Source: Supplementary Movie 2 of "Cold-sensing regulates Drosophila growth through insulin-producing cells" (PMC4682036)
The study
The authors rear fruit flies at different temperatures, measure body size, and test whether insulin-producing cells (IPCs), a group of neurons in the middle of the larval brain, have a part in how temperature affects growth.

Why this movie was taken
It is one of the calcium imaging tests of IPCs under a changing temperature. An early third-instar larva (dilp2-Gal4/+;UAS-GCAMP6.0/+) expresses the calcium sensor GCAMP6.0 in the IPCs (grey scale, brighter when calcium rises). The rear half of the larva was removed and the rest held under a coverslip on a temperature-controlled holder, on a fluorescence microscope with a x20 objective. The two clusters of IPC cell bodies are in view. The number at top left is the temperature in °C, taken from 25.0 to 30.5. Single panel; described as real time, with images acquired at 2.56 per second according to the methods; no clock or scale bar is printed.

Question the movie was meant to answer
Does the calcium signal in the IPCs change or stay the same when the temperature is raised?

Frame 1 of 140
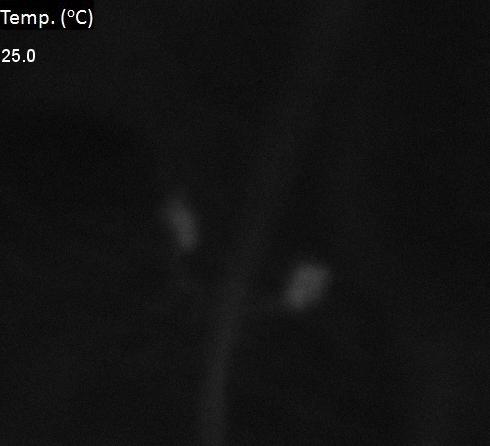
The insulin-producing cells (IPCs) are at a low GCaMP signal at 25.0 °C: both clusters, one on each side of the brain midline, glow only weakly above the surrounding tissue. In *Drosophila* there are 14 IPCs (PMC8281472), about seven per hemisphere, and here their cell bodies blur together, so each patch reports a group rather than one neuron. One cluster looks larger and somewhat brighter, but sensor amount, depth and focus could explain that as well as calcium. A very faint process runs from each cluster toward the midline, probably a neurite bundle. The dim band running between the clusters is probably autofluorescent midline tissue, such as gut or aorta.

From other work, IPCs act much like pancreatic beta cells: excitation opens voltage-gated calcium channels, and the calcium entry drives release of insulin-like peptides (Dilps) from terminals at the aorta and ring gland, promoting body growth. GCaMP brightening would therefore report excitation, not secretion itself.

Warming will test whether IPCs become active, either by sensing heat themselves or through input from thermosensory neurons, since the front of the larva remains attached. Warming alone tends to dim GCaMP-type sensors, so a rise would be meaningful. One frame cannot show whether this baseline is steady.

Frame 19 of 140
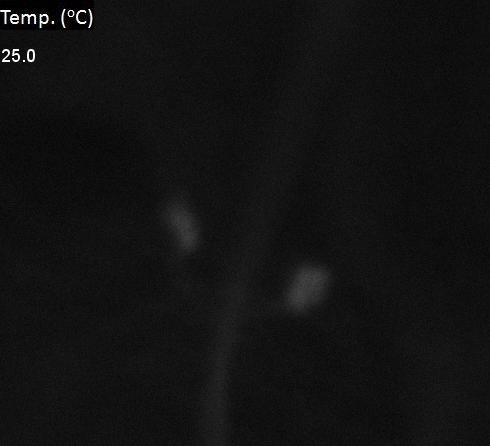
The IPCs stay at rest while the temperature holds at 25.0 °C: neither cluster shows a calcium transient over these 18 frames, which is about 7 seconds if every acquired image is shown. Both groups of cell bodies keep a weak GCaMP signal that wanders by only about 2% in either direction, with no trend shared by the two clusters, and the unlabelled midline tissue holds steady too. There is therefore no sign of falling calcium, and bleaching is negligible over this window.

This supplies the steady baseline that the first frame could not. Large calcium waves shared by many cells of a cluster would probably have shown up here, so a later rise during warming would be harder to dismiss as ongoing spontaneous activity. The quiet is not proof of electrical silence: isolated spikes, or activity in one or two cells, could be lost in the blurred group signal, and slower oscillations could be missed in so short a window.

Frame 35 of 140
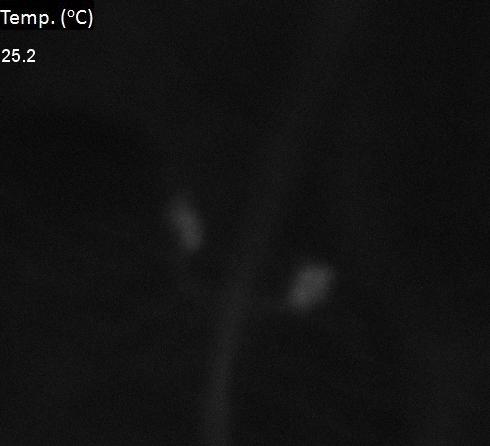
The IPCs remain at rest as warming begins: the reading stepped to 25.2 °C about 3 seconds ago, and the GCaMP signal in both clusters stays within about 2% of its starting level, with no transient in either. The faint process from the smaller cluster does dim, by roughly 10 to 15%, while its cell bodies hold steady. Both clusters shift together at about this time, so a change in depth or tilt is likelier than a local fall in calcium.

This says little yet about heat sensitivity. A 0.2 °C step is small, and the tissue may lag behind the reading if the sensor sits in the holder. From other work, larval cool-sensing neurons respond to changes of a few hundredths of a degree (PMC10641456), while warmth-activated channels such as TrpA1 need temperatures in the mid-20s or above. If such a pathway reaches the IPCs, its drive is probably still too weak, or too slow, to raise calcium visibly across a cluster.

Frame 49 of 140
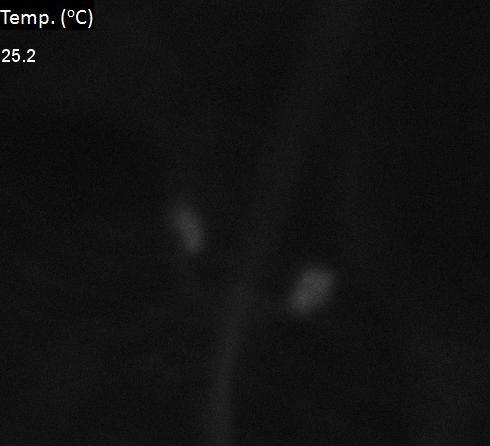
The IPCs are still at rest: the reading stays at 25.2 °C, and neither cluster's GCaMP signal rises or falls beyond flicker of about 1 to 2% over roughly 5 seconds, if every acquired image is shown. The small shift of both clusters, together with the midline tissue, is again movement of the preparation.

The printed value has now stood at 25.2 °C for about 9 seconds, after about 10 seconds at 25.0 °C, so it may be refreshed only in steps and need not mean that the temperature is flat. If the holder did reach 25.2 °C when the value appeared, a fast response that recruits many IPCs should have begun to show by now. A weak or slower response remains possible.

The faint processes running toward the midline from both clusters form a paired layout, which strengthens the reading of both as IPC neurites. They show no clear calcium rise. The one from the smaller cluster stays dimmer than at the start, while its cell bodies do not, so tilt or focus explains it best.

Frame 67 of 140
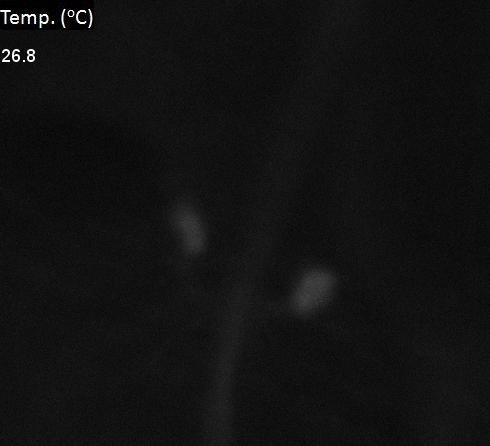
The IPCs stay at their resting calcium level as real warming gets under way: the reading goes from 25.2 to 25.7 and then 26.8 °C over about 7 seconds, if every acquired image is shown, while GCaMP in both clusters stays within 2 to 3% of baseline.

The printed value updates only every 6 to 10 seconds. Averaged over those holds, the warming rate has gone from about 0.05 to nearly 0.2 °C per second, so the ramp has accelerated and the temperature between updates is unknown.

The lack of response through the 25.7 °C reading argues against a highly sensitive, fast warm input that excites most IPCs together. It says almost nothing about 26.8 °C, which has only just appeared. Heat lag, a higher threshold (for example a TrpA1-type channel upstream), or slow relay could still delay activation. Slight heat-dimming of the sensor could mask a small calcium rise, but probably not a strong one.

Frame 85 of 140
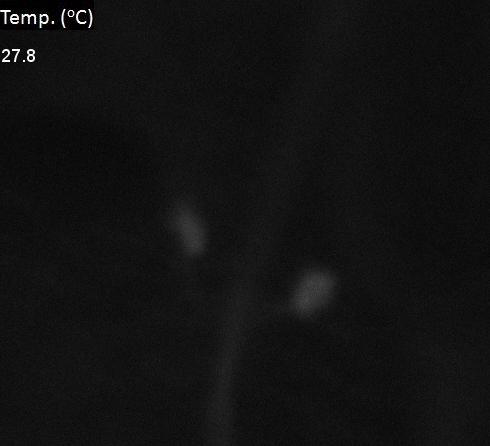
The IPCs still show no excitation as the reading climbs from 26.8 to 27.8 °C: over about 7 seconds, if every acquired image is shown, neither cluster brightens, and no calcium transient appears in the cell bodies or their faint neurites. If anything the clusters look marginally dimmer, close to the flicker, which heat-dimming of GCaMP, bleaching or focus could explain without any fall in calcium.

The last two display steps were 1.1 and 1.0 °C, so the ramp now looks roughly steady rather than still accelerating as I suggested.

The quiet after the 26.8 °C reading weakens the idea of a fast warm input that recruits many IPCs at about that temperature. From other work, some TrpA1-dependent warm neurons respond in this range, so such neurons might be active here without driving the IPCs, but this movie does not record them. Tissue lag, a higher threshold or a slow relay remain possible, and 27.8 °C has only just appeared.

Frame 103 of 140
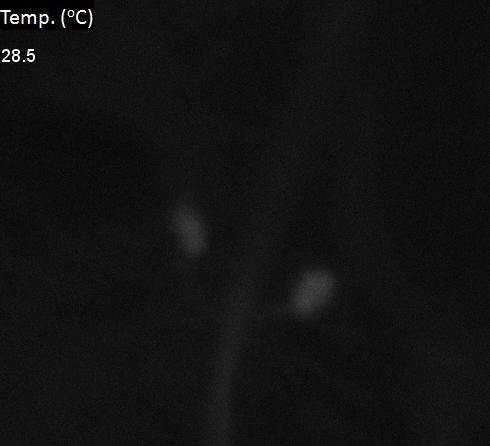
The IPCs remain at their resting calcium level as the reading rises from 27.8 to 28.5 °C, now 3.5 °C above the start. Neither cluster shows a transient or sustained GCaMP rise. Both sit about 2 to 3% below their starting level, in the direction expected from slow bleaching or heat-dimming of the sensor.

Fast routes are becoming less likely. If every acquired image is shown, about 14 seconds have passed since 26.8 °C appeared, so the tissue has probably warmed appreciably even if it trails the holder, and a relay of a few seconds has had time to act. The latest step is only 0.7 °C, but it followed the previous one after about 4 seconds, so the ramp continues at nearly 0.2 °C per second.

The silence argues against strong shared excitation by warmth, but does not show that the IPCs ignore temperature. Warmth could inhibit them, and GCaMP reports falls from an already low baseline poorly. The opposite stimulus does work: in the study's companion cooling movie, IPCs in another larva brighten two- to six-fold as the reading falls from 25.4 to about 21.5 °C.

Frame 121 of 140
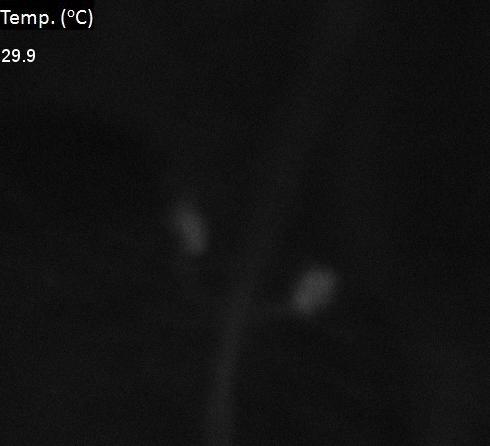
The IPCs stay at their resting calcium level as the reading climbs from 28.5 to 29.9 °C: neither cluster brightens beyond flicker, no transient appears in the cell bodies, and their neurites show no rise beyond noise. This 1.4 °C step is the largest so far, but it follows a hold of about 9 seconds, so the warming rate, about 0.15 °C per second, is much the same as before.

The 27.8 °C reading appeared about 14 seconds ago, if every acquired image is shown, so a fast shared response with a threshold near that value is now less likely, unless the tissue lags badly. Warming speeds channel gating and synaptic transmission in neurons generally, yet here it does not push the IPCs into visible group firing.

The quiet has one weakness: nothing has yet shown that the cells of this particular larva can still raise calcium. The sensor and preparation can report it, since IPCs brighten strongly in the companion cooling movie, but cooling or depolarising this same larva would settle the point.

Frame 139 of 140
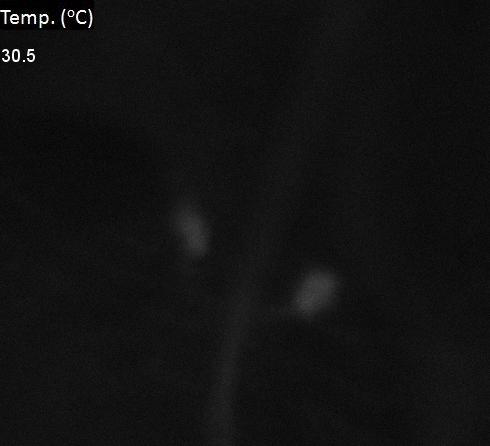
The IPCs end the warming test at their resting calcium level: as the reading goes from 29.9 to 30.5 °C, GCaMP in both clusters stays within flicker and no transient appears in the cell bodies. The smaller cluster recovers by about 2% while the larger loses about 1%. Opposite changes of this size fit slight movement better than a response.

Across a 5.5 °C rise lasting under a minute, if every acquired image is shown, the movie therefore gives no sign that warmth excites the IPCs as a group, directly or through fast sensory input. A slow relay is not excluded. In the study's optogenetic movie, IPCs brighten only about 37 seconds after red light begins to drive the 11216-Gal4 neurons, and the second cluster later still, so even the 26.8 °C reading has not had that long to act. The test is weakest at 30.5 °C, which appeared only in the last couple of seconds.

If temperature affects growth through these cells, a cold input is the leading candidate. In companion movies, IPCs brighten on cooling, and several 11216-Gal4 neurons at the front of the larva lose about half their GCaMP signal on warming while neighbouring cells do not. Warming may therefore withdraw an excitatory input that is already weak at 25 °C. Inhibition, or slower changes in Dilp production and release over hours to days, could also contribute. This one preparation cannot separate these.

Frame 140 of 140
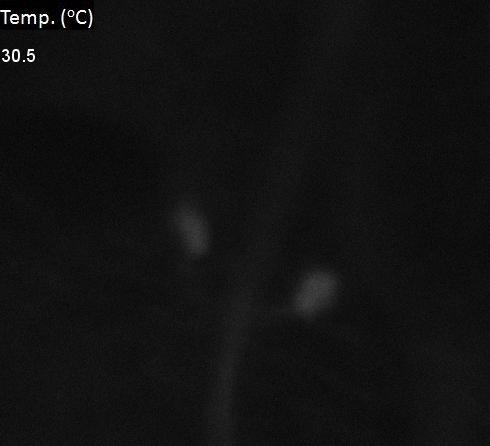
The IPCs do not visibly change in this last step: the reading stays at 30.5 °C, and neither cluster's GCaMP signal rises. Differences of about 1% in the clusters, and a little more in their very faint neurites, over a single frame of about 0.4 seconds are flicker and do not show a change in calcium.

One extra frame adds almost nothing about 30.5 °C, because a slow sensory relay or lagging tissue would need longer to show an effect. The movie ends with the IPCs giving no visible group response to warming, their cell bodies only about 2 to 3% below the starting level, and with this larva's own ability to respond still untested.

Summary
The IPCs sit as two clusters of neurons, one on each side of the larval brain midline. From other work, their excitation lets calcium in and drives release of insulin-like peptides that promote growth. GCAMP6.0 reports that calcium, not secretion itself.

Times assume every acquired image is shown, giving about 55 seconds in all. The reading stood at 25.0 °C for 10 seconds and 25.2 °C until 19 seconds, and both clusters kept a weak, steady signal. It then stepped to 25.7 °C at 19 seconds, 26.8 °C at 25, 27.8 °C at 33, 28.5 °C at 37, 29.9 °C at 46 and 30.5 °C at 52. The unequal steps come largely from uneven refreshing of the printed value; from 25.7 to 29.9 °C the ramp ran at a fairly even 0.13 to 0.18 °C per second. Neither cluster showed a transient or sustained rise in any frame. Both ended about 2 to 3% below their starting brightness, which bleaching, heat-dimming of the sensor or focus could explain. The clusters shifted a little with the midline tissue, so the preparation moved. The IPCs therefore showed no visible group excitation during rapid warming.

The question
The calcium signal stays essentially the same when temperature is raised. Frames 1 and 35 give the baseline, and frames 85 (27.8 °C), 121 (29.9 °C) and 140 (30.5 °C) show both clusters no brighter beyond flicker of 1 to 2%. In the companion cooling movie, IPCs of another larva brightened two- to six-fold, so a response of that size could not have been missed here.

The movie answers clearly for a large, fast rise shared by many IPCs, at least up to about 28.5 °C, but only partly for the wider question. The highest reading lasted only seconds, the tissue may lag the holder, and a small rise could be hidden by heat-dimming or by blurring of single cells. A slow relay is also possible: in the optogenetic movie the IPCs brightened about 37 seconds after their 11216-Gal4 input began to be driven. Falls from a low baseline would be hard to see. This is one animal, with no stimulus showing that its own IPCs could respond.

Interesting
1. Warming may remove an input rather than add one. In the companion warming movie, several 11216-Gal4 neurons at the front of the larva lost about half their GCaMP signal by 30 °C while neighbouring cells kept theirs, and driving 11216-Gal4 neurons with light excites IPCs. The IPCs here barely changed, so this input is probably contributing little to their calcium at 25 °C. Confidence is moderate, because the recordings come from different larvae. Imaging both cell groups in one larva through warming and then cooling would test it.

2. The IPCs show no spontaneous shared transients even before warming. They may be silent in this nutritional or dissected state, or fire without synchrony. Confidence is moderate for group activity and low for single cells. Longer single-cell imaging or patch recording, with potassium depolarisation as a positive control, would test this.

3. Faint processes run from both clusters toward the midline. The one from the smaller cluster dims by about a quarter, mostly before much warming, while the one from the larger cluster becomes slightly clearer and the cell bodies hold steady. Opposite changes like these point to tilt or depth as the preparation moves, rather than calcium. They are probably IPC neurites, since similar processes brighten with the cell bodies in the cooling movie, but are too dim to exclude local calcium signals. GCaMP imaging focused on them and their terminals, with a calcium-insensitive red protein in the same cells, would test for local responses.

